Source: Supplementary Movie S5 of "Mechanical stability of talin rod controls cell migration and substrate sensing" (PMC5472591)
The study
Talin links integrin receptors to actin in cell-matrix adhesions, and its rod is a chain of helical bundles that can unfold under force. The authors put serine point mutations into the core of one bundle, R3, to make it mechanically less stable, and test what this does to adhesions and cell behaviour.

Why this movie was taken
To follow adhesions in live cells. The cells are mouse embryonic fibroblasts lacking both talin genes (TLN1-/-TLN2-/-), transfected with GFP-tagged talin-1. Grey level shows talin-GFP. Left column: wild-type talin-1 (WT Tal1-GFP). Right column: the mutant with four serine substitutions in R3 (Tal1-4S-GFP). There are two fields per construct, one above the other. Cells were plated on fibronectin-coated coverslips, allowed to attach for 15 min, then imaged every 60 s for 120 min. The printed clock runs from 00:15:00 to 02:14:00 (h:min:s) and appears to count from plating. Imaging settings were the same throughout, so adhesion brightness can be compared. Scale bar 20 µm.

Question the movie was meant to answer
How do talin localization and the formation, maturation and disassembly of adhesions compare between cells with wild-type and 4S talin?

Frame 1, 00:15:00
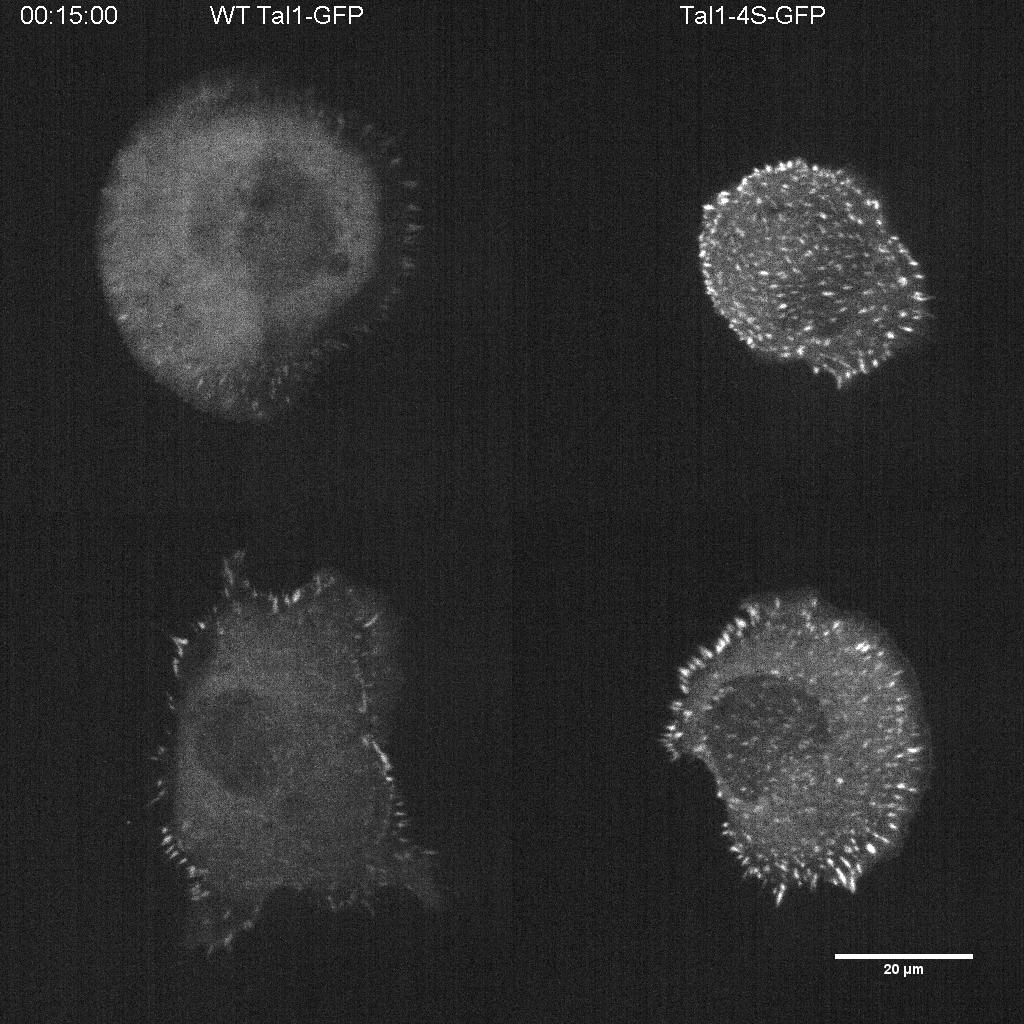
Talin is the link these fibroblasts need to grip fibronectin: its head binds and activates integrins, while its rod binds actin, directly and through vinculin. With both talin genes gone, the adhesions here should depend on the GFP-tagged version. In other work, much cytosolic talin is folded and autoinhibited, and R3 is among the first rod bundles to open under actomyosin pull, exposing vinculin sites and losing its binding to RIAM [PMC7305319]. The serines in 4S should let R3 open at lower force, so the experiment asks whether that threshold governs where adhesions form, and how they grow and turn over.

At 15 min all four cells have attached and begun spreading, but talin is partitioned differently. Wild-type talin is largely cytoplasmic, around a darker nucleus, with small adhesions confined to the margin, faint in the rounded cell and sharper in the angular one. Talin-4S is already concentrated in brighter adhesions, and it is beneath the body that they are so much more numerous: the smaller cell carries them across its whole underside, and the other has thick radial ones near its edge plus weaker puncta beneath the nucleus. Probably an easily opened R3 recruits vinculin and stabilizes clusters under little tension, even away from the edge; it could also unmask the neighbouring actin-binding site, since deleting R2R3 gives large, stable adhesions even without vinculin [PMC4686655]. Diffuse talin is similar in the two upper cells, so expression alone is an unlikely cause, but spreading stage could contribute, with only two cells per construct.

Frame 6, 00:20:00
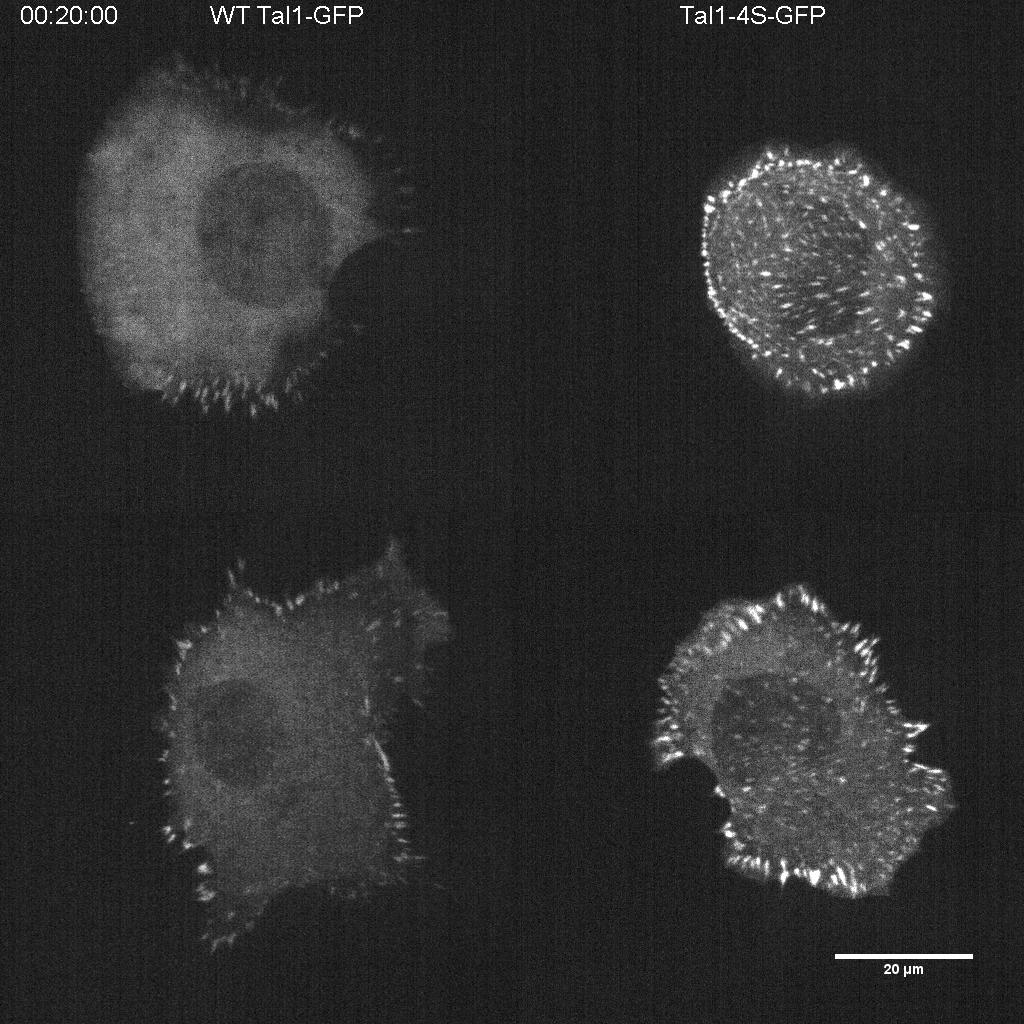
The cells are moving from even spreading to selective protrusion and retraction, and both talins support adhesions through it. The upper wild-type cell inches out on one flank while the opposite flank caves in toward its remaining adhesions, and the margin between them gathers a row of longer radial ones. The lower cell pushes a thin lamella from one corner, where faint new adhesions appear, while the long streak on its older edge persists.

The lower 4S cell loses its smooth lamella on one side within about three minutes, leaving a scalloped edge pinned at bright adhesions. It then extends a rim beyond the adhesions on the opposite side and seeds new ones there. So 4S adhesions can still assemble and remodel. In the smaller 4S cell, the central adhesions persist and look longer and more aligned, suggesting actin cables pull on them, though actin is unseen. Persistence beneath the nucleus fits stabilization of clusters at low force, but five minutes cannot establish slower turnover.

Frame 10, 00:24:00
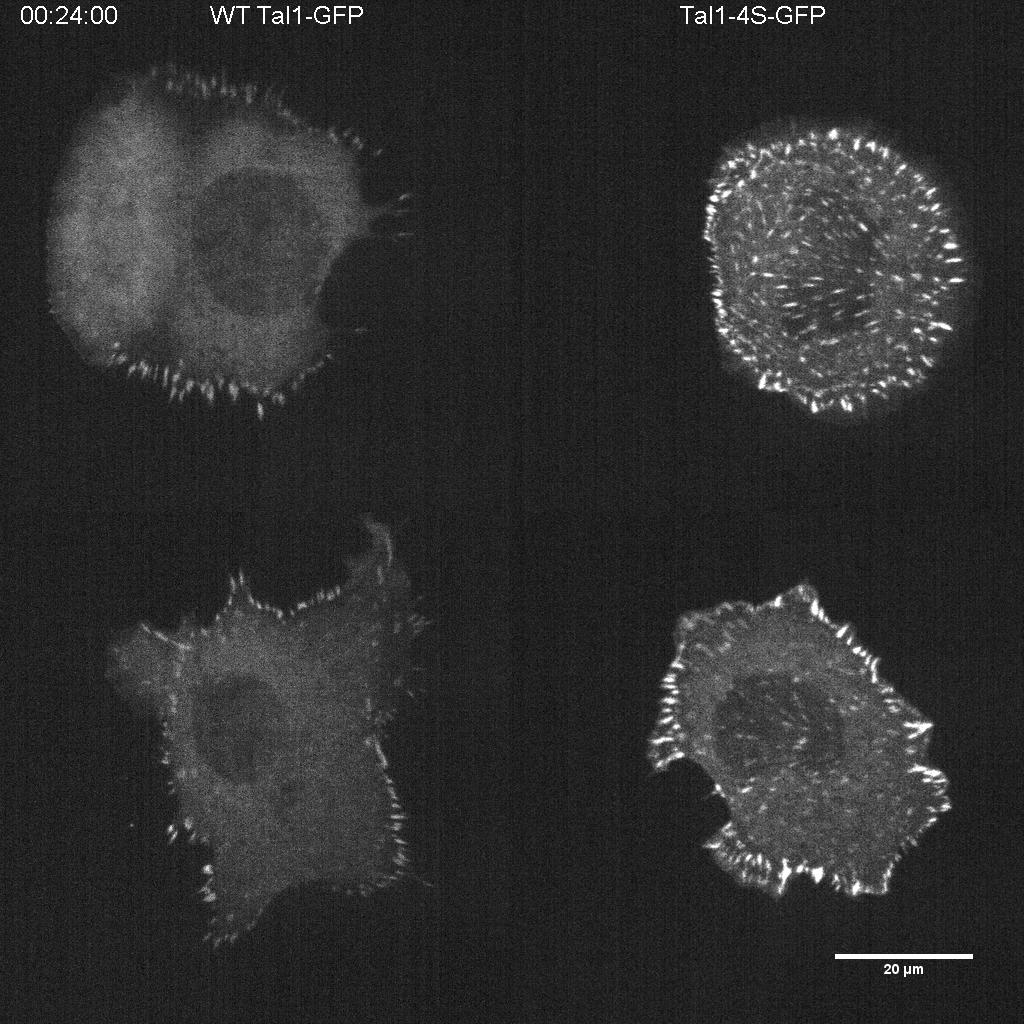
The cells keep polarizing, and the talins differ more in where adhesions last than in whether they form. The upper wild-type cell advances one broad flank by nearly 5 µm in four minutes. That front shows almost no talin clusters, while radial adhesions line its two sides and a few faint ones hold the trailing strands. Actin polymerization probably drives the front over weak or short-lived contacts. The lower cell pulls in part of its first lamella and pushes out another from the opposite flank, beyond an older adhesion row.

The smaller 4S cell spreads mainly away from one stationary edge. As its margin passes the early ring of dots, new radial adhesions form and lengthen outside it and part of the old ring fades, yet many clusters under the nucleus persist. In the other 4S cell, thick adhesions on one flank and many puncta beneath the body weaken. 4S adhesions can therefore disassemble quickly, so any stabilization is partial and probably depends on location.

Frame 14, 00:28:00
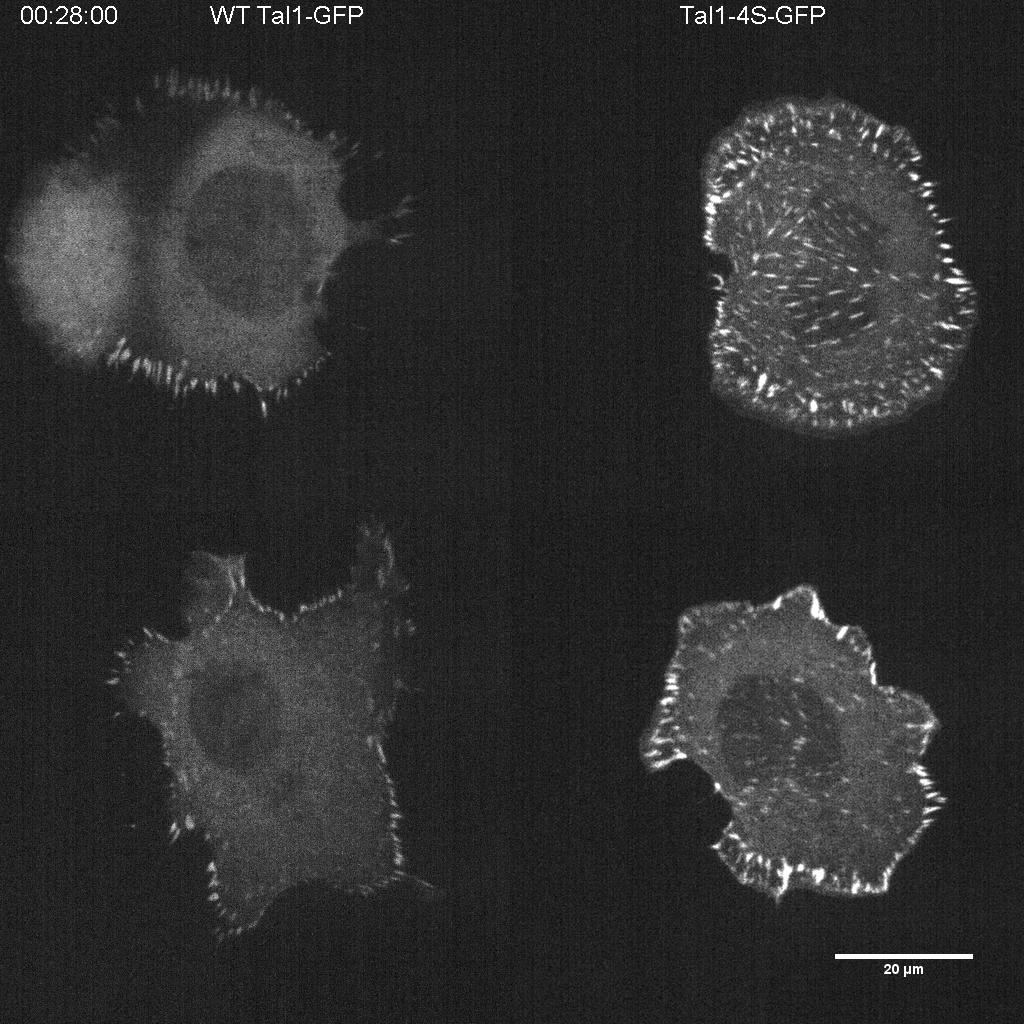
The upper wild-type cell now drives cytoplasm forward as a bulge rather than a flat lamella. Its front advances another 5 µm or so while narrowing, becomes rounder and more intense in diffuse talin, and is set off from the nuclear region by a dim band. This looks like pressure from actomyosin contraction filling a thick, poorly attached lobe, so my earlier suggestion of polymerization-driven spreading now seems less likely. Its lower flank stays anchored, and faint adhesions remain where the other flank draws in. The lower wild-type cell instead stabilizes its side lamella with new radial adhesions within minutes, and sends another from a pointed corner.

The upper 4S cell spreads around an indenting edge, seeding a broad band of adhesions behind its new rim. Clusters beneath the nucleus persist, lengthened and aligned, while those on one side of it thin out. The other 4S cell loses much of an adhesion row along one flank. Persistence therefore still depends on location, probably on local tension or actin organization.

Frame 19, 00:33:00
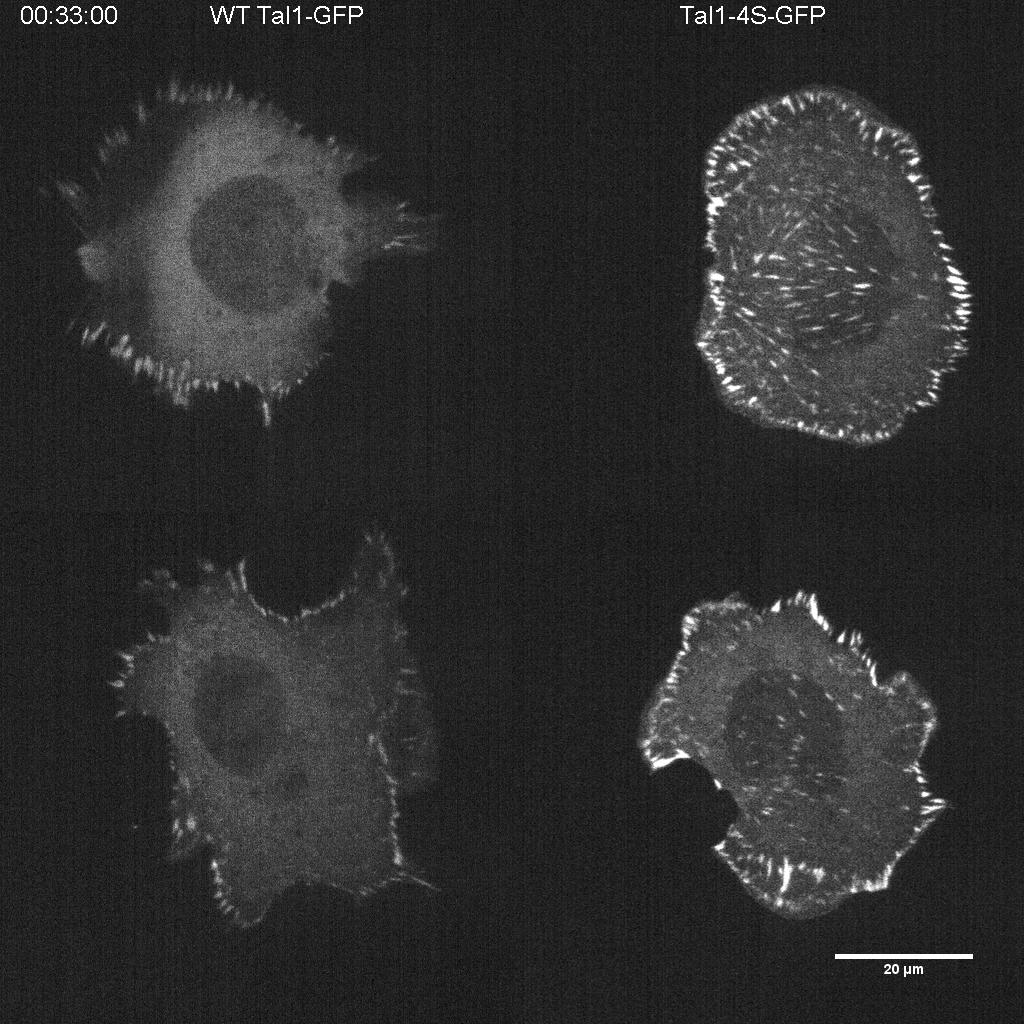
The upper wild-type cell loses its bulging front. The lobe advances slightly for about two minutes, then collapses, its tip withdrawing at least 11 µm in three minutes to a small knob. This supports poor anchorage: the lobe never gained many talin clusters, whereas the adhered flanks stay put and show adhesions closer to the former front. Contents probably drain back as cortical tension closes the lobe; thinning or lifting from the focal plane could add to the fading. On the opposite side, the margin refills around the trailing adhesions. The lower wild-type cell pushes a faint lamella past its older adhesion row, again with few clusters at first.

The upper 4S cell fills in its indented edge and trims its broad peripheral band to a narrower rim of strong adhesions, while many clusters under the nucleus persist. The lower 4S cell advances a rim past thick adhesions and starts small ones in it. 4S thus permits peripheral remodelling, with sub-nuclear retention still the clearest difference.

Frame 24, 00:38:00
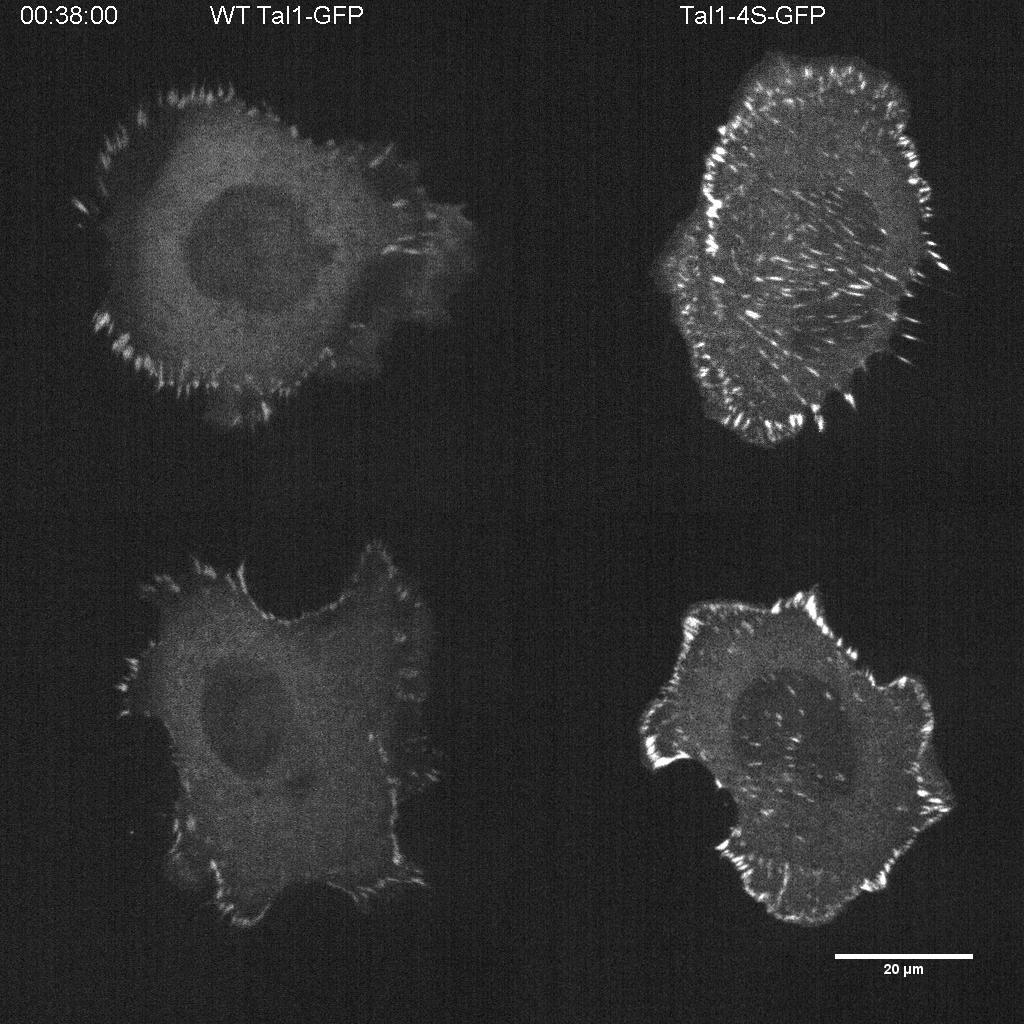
The upper 4S cell is polarizing: one flank retracts about 10 µm while the opposite flank and an adjoining end advance roughly 6-7 µm. On the retracting flank, the thick adhesions thin, and several slide inward about 3 µm before being left at the tips of tapered tethers. Contraction is probably pulling the edge in faster than these adhesions release, so 4S talin slows neither protrusion nor retraction enough to keep this cell round. New small clusters form behind the advancing rim. Sub-nuclear adhesions persist, many elongated toward the withdrawing edge, consistent with tension along that axis.

The upper wild-type cell reverses direction: within about three minutes of its lobe's collapse, a broad lamella fans out past the old trailing adhesions, then slows. It probably relieved tension there, allowing renewed protrusion. The lower wild-type cell gains adhesions near its side lamella's outer edge, while its older row persists. The lower 4S cell barely moves, but its thick radial adhesions at one end largely disassemble, again showing that stabilization is local.

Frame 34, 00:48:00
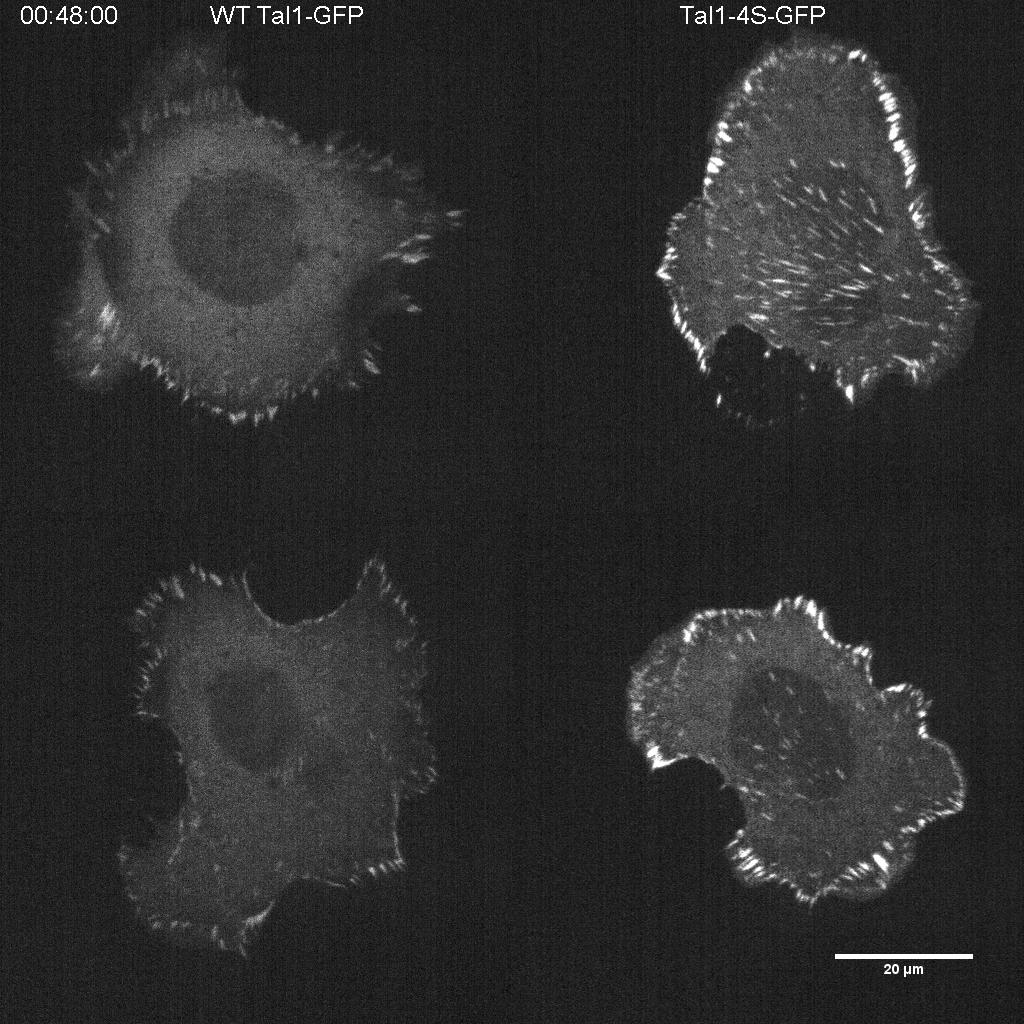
The upper 4S cell rips a large adherent lobe off the fibronectin. Its retracting flank first reverses, spreading about 8 µm within a few minutes and enclosing adhesions that had sat on tethers, so the polarity I described was transient. At 0:47 a notch opens beside the adhesion row of the adjoining end, and by 0:48 that end has collapsed by roughly 13 µm although strong adhesions anchored it. Dim talin-4S spots remain on the vacated footprint, suggesting tension tore some adhesion material from the cell while most talin dissociated or withdrew with it; lifting could also hide some. Strong 4S adhesions thus do not guarantee attachment. Elsewhere its rim consolidates into fewer, larger adhesions, and sub-nuclear ones persist.

The upper wild-type cell trims its recent lamella to points held by longer adhesions and protrudes on other flanks. The lower wild-type cell extends a corner lobe, gains adhesions at its edge and loses the older streak behind. The lower 4S cell advances two rims, keeping weak sub-nuclear clusters.

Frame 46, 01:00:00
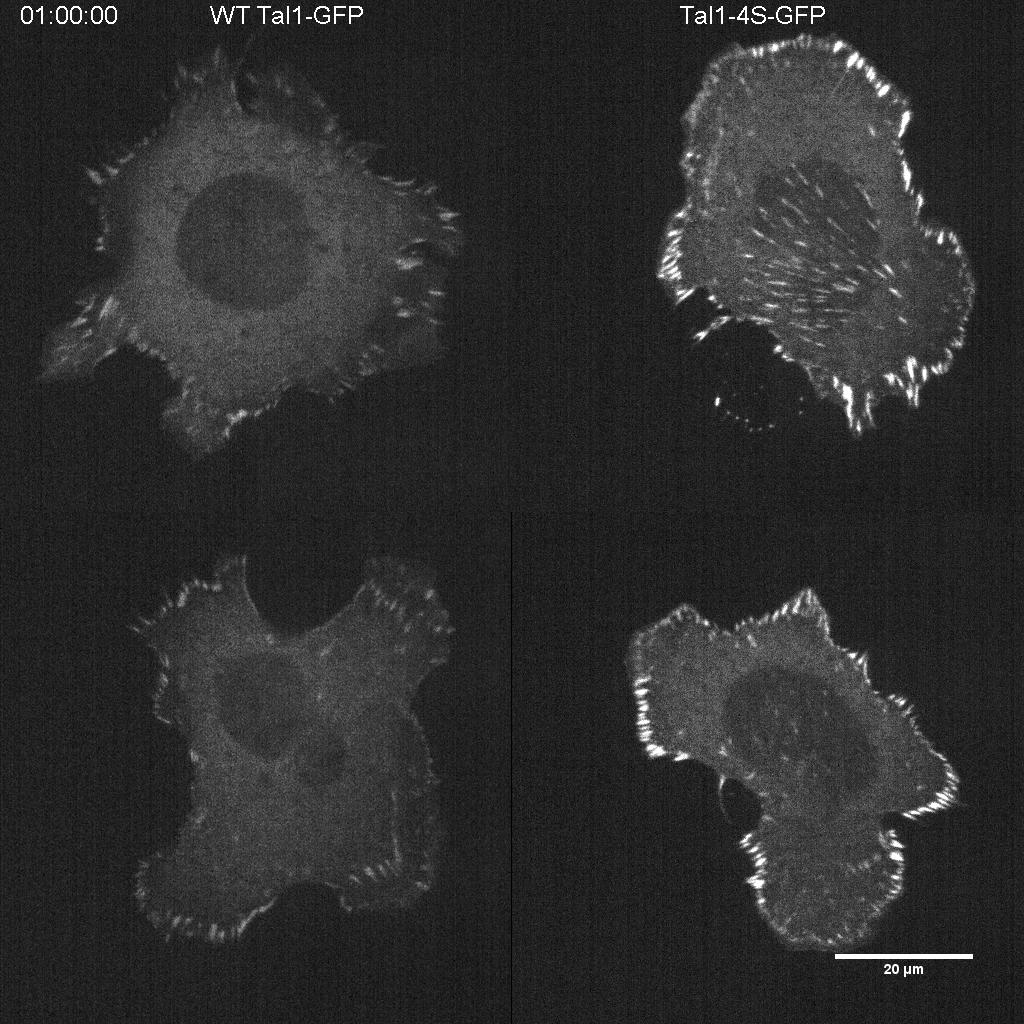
The cells renew their edges largely by replacing adhesions, and only the upper 4S cell clearly holds a dense older population beneath its body. There, aligned talin-4S clusters under the nucleus last the full 12 min, while strong adhesions on one flank fade as a new rim spreads up to 5 µm beyond them. Spots on the torn-off lobe's footprint stay fixed outside the cell, so they are probably detached adhesion material rather than parts of a lifted lobe.

The lower 4S cell pushes one end out about 6 µm while its waist narrows, probably by contraction between anchored lobes. It consolidates adhesions at its sides, but its sub-nuclear clusters thin to a sparse, dim few, a little over half the number of 12 min earlier, while its edge stays in focus. I should therefore limit sub-nuclear persistence to one cell: the mutation does not ensure it, and local tension probably matters.

Both wild-type cells keep probing: the upper one puts out several lamellae and withdraws the tip of one, while the lower extends a rim past an old adhesion row. Their adhesions remain dimmer and mostly peripheral.

